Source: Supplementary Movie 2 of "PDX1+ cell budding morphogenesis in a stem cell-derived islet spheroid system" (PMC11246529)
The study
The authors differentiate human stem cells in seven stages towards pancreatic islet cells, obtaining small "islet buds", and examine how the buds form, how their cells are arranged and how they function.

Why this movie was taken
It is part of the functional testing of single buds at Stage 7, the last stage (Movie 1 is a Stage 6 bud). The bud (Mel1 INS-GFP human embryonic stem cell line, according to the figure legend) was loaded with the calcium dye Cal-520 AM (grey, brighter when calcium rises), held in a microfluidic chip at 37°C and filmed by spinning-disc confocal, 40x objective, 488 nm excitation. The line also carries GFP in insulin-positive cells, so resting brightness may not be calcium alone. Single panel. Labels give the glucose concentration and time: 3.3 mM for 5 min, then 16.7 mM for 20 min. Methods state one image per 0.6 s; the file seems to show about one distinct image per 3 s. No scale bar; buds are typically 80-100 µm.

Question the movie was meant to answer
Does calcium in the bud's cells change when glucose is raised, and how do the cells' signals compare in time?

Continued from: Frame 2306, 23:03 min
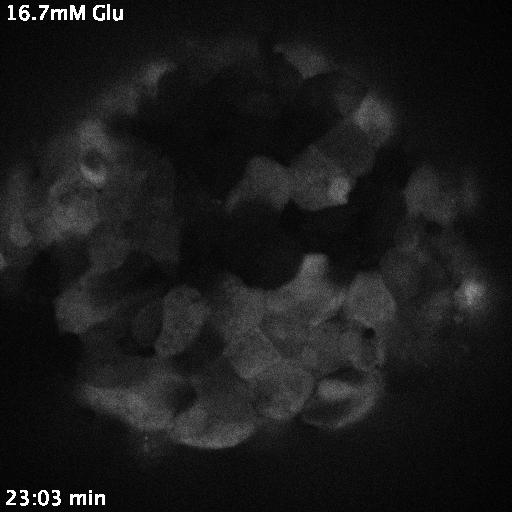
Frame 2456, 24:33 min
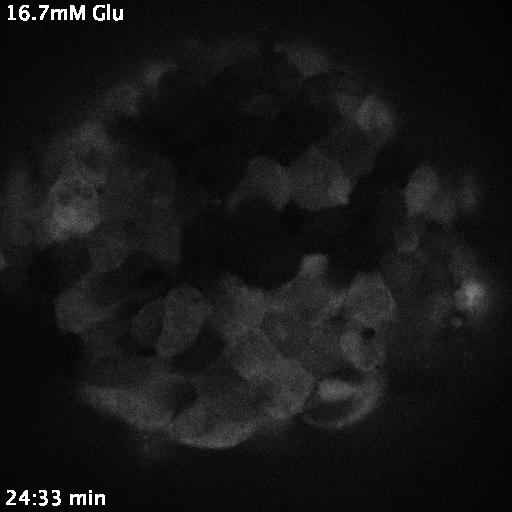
The bud's glucose-driven plateau collapses over little more than a minute, and the polygonal sheet returns to about its 3.3 mM level although the label still reads 16.7 mM. The left, lower-rim, right-edge and flattened lower-right cells are halfway down by about 23:00, the upper and middle cells by about 23:15–23:25, the lobed and lower-left cells by about 23:35, and the pair above the central dark area with its small bright body by about 23:50–24:00; the large left-hand cell, last to rise, is among the last to fall. By 24:33 the upper, middle, left and right-edge cells are at or near their resting brightness. The spread is wider than at onset, but the fall is shared.

Bleaching, weaker illumination or a focal jump would not spare the cells that stay up: the cell far outside the right edge remains bright, one upper-left rim cell starts to brighten, and a few spontaneous cells still flash. Channels have probably closed or inactivated so that clearance wins. Failing metabolism or an early solution change could also do it, and the movie cannot tell.

The crescent cell's body is plainly visible again beside its vacuole, mainly because its neighbours have dimmed.

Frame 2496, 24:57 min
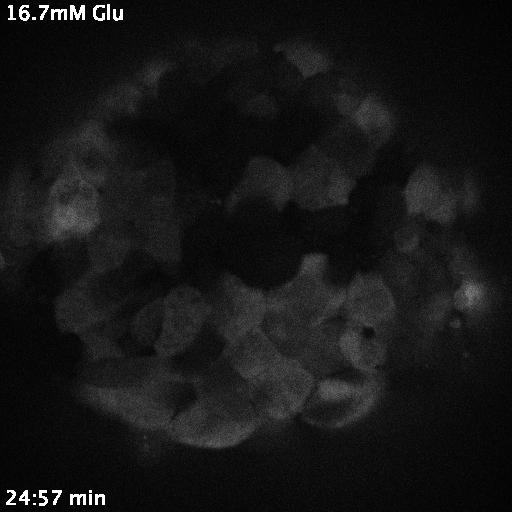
At the end of the 20 min glucose exposure, the polygonal sheet sits at about its resting calcium level. It looks brighter than the enclosed cells beside it, but so it did at 3.3 mM, so this contrast is no sign of continuing calcium entry. The last responders are finishing their fall: the large left-hand cell and the pair above the central dark area keep dimming, and the small bright body beside the pair loses its remaining contrast.

A few cells move the other way. One upper-left rim cell has brightened by about a tenth since 24:33, and the crescent cell's body beside its vacuole by a similar amount, to above its level just before the glucose switch. A small cell at the upper right rim flashes at 24:45 and 24:54. The crescent cell was active at 3.3 mM and low while the sheet was high, so its return as the sheet goes quiet would suit a cell inhibited by active beta-like neighbours, as an alpha- or delta-like cell might be; one small rise cannot establish that. A cell outside the right edge looks brighter only at 24:57, too briefly to call a transient.

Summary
In mature beta cells, glucose metabolism closes K-ATP channels, depolarises the membrane and admits calcium. At 3.3 mM most of the bud was quiet, but about ten scattered cells fired on their own. After the switch to 16.7 mM, calcium first dipped by about 15% in nearly every cell (about 05:00–05:45), probably as SERCA pumps filled the endoplasmic reticulum. First responders rose from about 05:42. The polygonal sheet joined in order from left to right between about 05:54 and 06:12; the large left-hand cell rose last, over about two and a half minutes. Responders then held a high plateau on which they dipped and recovered together (06:36, 07:09, 10:06), every 20–30 s at first and more weakly later. The plateau declined slowly from about 12 minutes, then collapsed between about 22:45 and 24:15, returning most of the sheet to its resting level while the label still read 16.7 mM.

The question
Calcium clearly changes after glucose is raised: compare 05:42 with 06:12. Resting INS-GFP cannot explain changes within seconds. Glucose is the likely cause, and a dip followed by a rise is the expected beta-cell sequence. One bud with no mock switch cannot prove it, but the Stage 6 bud, filmed through the same step, shows neither a bud-wide dip nor a sustained plateau.

In time, two groups separate. The responders act as a loose unit: the first rise crosses the sheet at roughly 3 µm/s, within the 0.16–3.3 µm/s reported for first-phase responses in mouse islets (PMC9506623), and short dips are then shared within about 3 s. Cell outlines and debris do not change in these dips and several cells do not take part, so focus and illumination do not explain them. Coupling is likely, but similar thresholds or a common drive are not excluded. The second group, the spontaneous cells, ignores the sheet's dips. Images every 3 s cannot follow electrical waves.

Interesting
Several upper-rim, right-edge and left-hand cells fire alone at both glucose levels, pausing around the switch. Other stem-cell-derived islets contain cells that oscillate at low glucose and change little at high glucose (PMC9287162), and mouse alpha-cell calcium is not lowered by glucose (PMC3471958), so alpha-like is plausible but unproven. The crescent cell differs: active at 3.3 mM, quiet by about 04:15, low throughout the plateau, and slightly raised again at 24:57. Staining the same bud for glucagon, somatostatin and insulin would test these identities.

I am confident that the late collapse is real calcium, since some cells stay bright or brighten, but not of its cause. Failing metabolism, channel inactivation or an early change of solution all fit. A tracer dye in the perfusate and a final KCl pulse would separate them. The slower decline before it may include bleaching; a ratiometric sensor would show how much.

The central space stays dark throughout and its faint rise is probably stray light. It could be a cavity, dead cells or cells the dye never reached; a membrane dye with a viability stain would distinguish them.

